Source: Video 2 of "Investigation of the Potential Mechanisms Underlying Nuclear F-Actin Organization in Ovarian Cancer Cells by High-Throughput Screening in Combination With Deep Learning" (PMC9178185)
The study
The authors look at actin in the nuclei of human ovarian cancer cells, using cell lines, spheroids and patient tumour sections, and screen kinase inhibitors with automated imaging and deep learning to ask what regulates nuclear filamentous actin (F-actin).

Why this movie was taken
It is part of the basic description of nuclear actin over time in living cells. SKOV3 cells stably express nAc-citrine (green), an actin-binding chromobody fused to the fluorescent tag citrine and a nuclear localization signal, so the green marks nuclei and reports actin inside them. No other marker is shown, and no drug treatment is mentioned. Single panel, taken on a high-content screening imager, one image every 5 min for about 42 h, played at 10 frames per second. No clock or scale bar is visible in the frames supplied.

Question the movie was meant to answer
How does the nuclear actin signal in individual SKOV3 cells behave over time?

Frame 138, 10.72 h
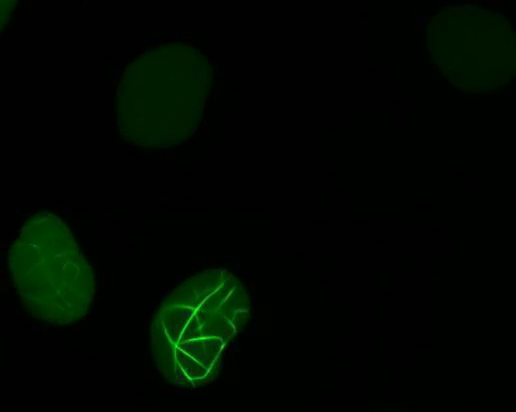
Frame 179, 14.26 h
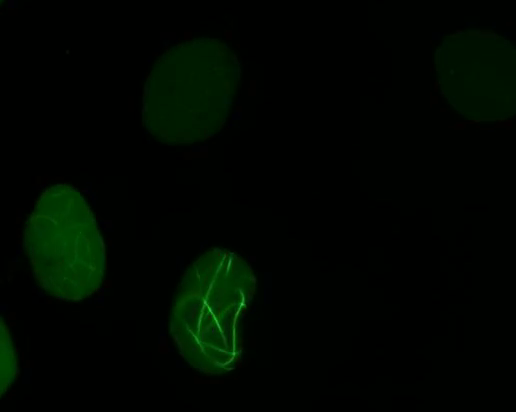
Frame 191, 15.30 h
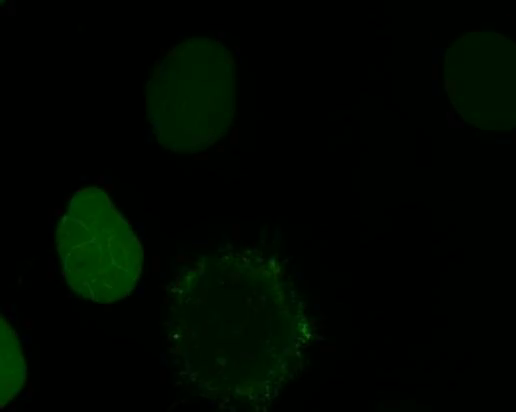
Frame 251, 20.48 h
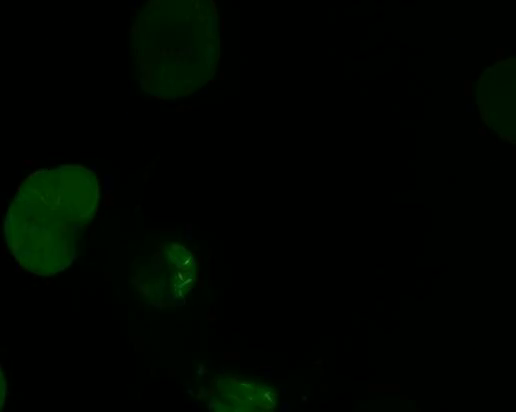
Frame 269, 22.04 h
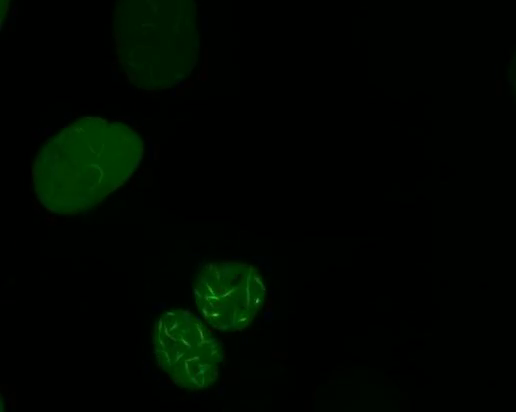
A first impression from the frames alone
The cell with thick nuclear actin bundles spends about twice as long in mitosis as its neighbours. Frames and notes: the cabled cell loses its nucleus at 15.21 h, shows two rims only by about 17.72 h, and has re-formed nuclei at about 18.2 h at the earliest, a gap of about 3 h. At 17.98 h both daughters still look like punctate rims without crisp nuclei. The other three gaps are about 1.5 to 1.6 h: lower-left 1.82 to 3.46 h, top-right 2.68 to 4.15 h, upper cell 22.21 to 23.85 h. Nuclear loss to visible cleavage takes about 2.5 h here, against about 1 h in the top-right cell and 1.2 h in the upper cell. The notes time each gap but never compare them. Inference: remnants of bundles, or the actin and cofactors they held, may slow spindle assembly or chromosome alignment and prolong the checkpoint. Alternatively, an abnormal cell may have both cables and slow mitosis. There is only one cabled division, so this is a lead.

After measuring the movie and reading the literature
One actin-cabled cell divides slowly; others do not
One ovarian cancer cell with thick actin cables in its nucleus took about twice as long to divide as its neighbours, but three of the five cabled cells followed across three movies divided at normal speed, so cables alone do not predict slow division, although the two slowest divisions of ten were both in cabled cells.

The deciding test, chromatin and spindle imaging in many pre-scored cells, cannot be run on these movies. What can be tested is whether cabled cells generally divide slowly, and that came out against the first reader's inference in three of five.

The main movie does contain one slow division. The cell with thick nuclear actin cables is intact at frame 189, has lost its nuclear signal at 190 and is first split in two at 218: about 2.3 h at 5 min per frame. The upper neighbour takes 15 frames and the top-right cell about 11-13. Nuclei return after 32-34 frames, against 16-18 in three neighbours. No frames repeat and cleavage itself is late, so this is not just slow return of the reporter.

The companion movies hold four more cabled divisions. In Video1 the densest cable network breaks down at 46 and furrows at 56: 50 min, the fastest of ten. In Video3 a rod-filled nucleus takes 13 frames and a thick-bundled edge cell about 17. Smooth or assumed-smooth cells take 13 to about 21. Medians are 17 frames for five cabled and 15 for five smooth cells, with no rank difference (p=0.84). In these cells there is no consistent doubling; a modest effect cannot be excluded. Nor do remnants track delay: bundles vanish within one or two frames of envelope breakdown, and the fast cells had at least as much.

The fourth goes the other way. A Video1 cell with thick straight rods enters mitosis at about frame 123 and still appears as one rounded rim at 300, roughly 15 h, with no division seen. It is partly outside the field, so identity and fate are less secure. It and the main cell are the two slowest of ten; both had sparse thick bundles. Counting alone gives that pairing about one chance in five, and the subclass was noticed afterwards. One thick-bundled cell at normal speed speaks against it.

The source paper does not analyse mitosis in the text and figures I read; Figures 2-3 and Images 2-3, on the inhibitor screen, were not opened. The general idea is in print: U2OS cells with filaments of overexpressed nuclear actin were not seen to complete mitosis (PMC4110419). Here four of five cabled cells divide. The best reading is ordinary variation, with cables not sufficient for delay; cause is untested.

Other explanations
1. Cables or their released actin delay mitosis generally (first reader's inference): about 8%. For: 2 of 5 cabled cells slow, 0 of 5 smooth. Against: 3 of 5 cabled cells normal; remnants vanish at once.
2. Only a subclass (sparse thick straight rods) delays, or marks an already abnormal cell: about 17%. For: both slow cells look so. Against: post hoc, n=2; the Video3 edge cell also had thick bundles at frame 92 and took 17 frames. The main cell's nuclear area (median 6071 px) was below the upper cell's (7404 px), giving no sign of raised ploidy, which area only weakly reports.
3. Timing artefact (focus, missing frames, late re-import): about 5%. Against: no repeated frames, one ring in every frame viewed from 191 to 217, and cleavage itself is late. A dropped acquisition cannot be fully excluded without a clock.
Phototoxicity or reporter binding to actin may add to slow divisions; untestable without unlabelled cells.

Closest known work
PMC4110419 (opened, passages): in U2OS cells overexpressing NLS-actin-EYFP, no cell with nuclear filaments was seen to progress through mitosis (data not shown), while cells with homogeneous nuclear actin divided normally; proliferation fell, and binucleate cells and micronuclei were seen. Same: nuclear filaments linked to impaired mitosis, reporter moving to the plasma membrane in mitosis. Different: overexpressed actin there, a chromobody here; here 4 of 5 cabled cells divide, 3 at normal speed. What is left as new is small: a counter-example that chromobody-marked cables are compatible with normal mitotic timing, and an untested hint about bundle type.
PMC7018727 (abstract opening only): ovarian cancer cultures show profound mitotic heterogeneity; no nuclear actin, SKOV3 not checked.
PMC13258745 (abstract opening only): a perinuclear, not intranuclear, actomyosin network acting just after envelope breakdown.
PMC5053997 (abstract opening only): disease-model nuclear actin polymerization; mitosis content not checked.

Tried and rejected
Fixed-window smoothed-intensity traces for ten divisions: clear in the main cabled cell, contaminated by neighbours in several others (lower-left main, upper main, Video1 right-edge and lower-right), so not used for timing. Automatic nuclear tracking in Video1 failed because the threshold was below background. A nucleus in Video1 breaks down at about 494-496, but the movie ends before division. A possible Video3 event near frames 333-337 at the top could not be timed. Ploidy by nuclear area: no support. 'Cables neither necessary nor sufficient' was narrowed to 'not sufficient'.

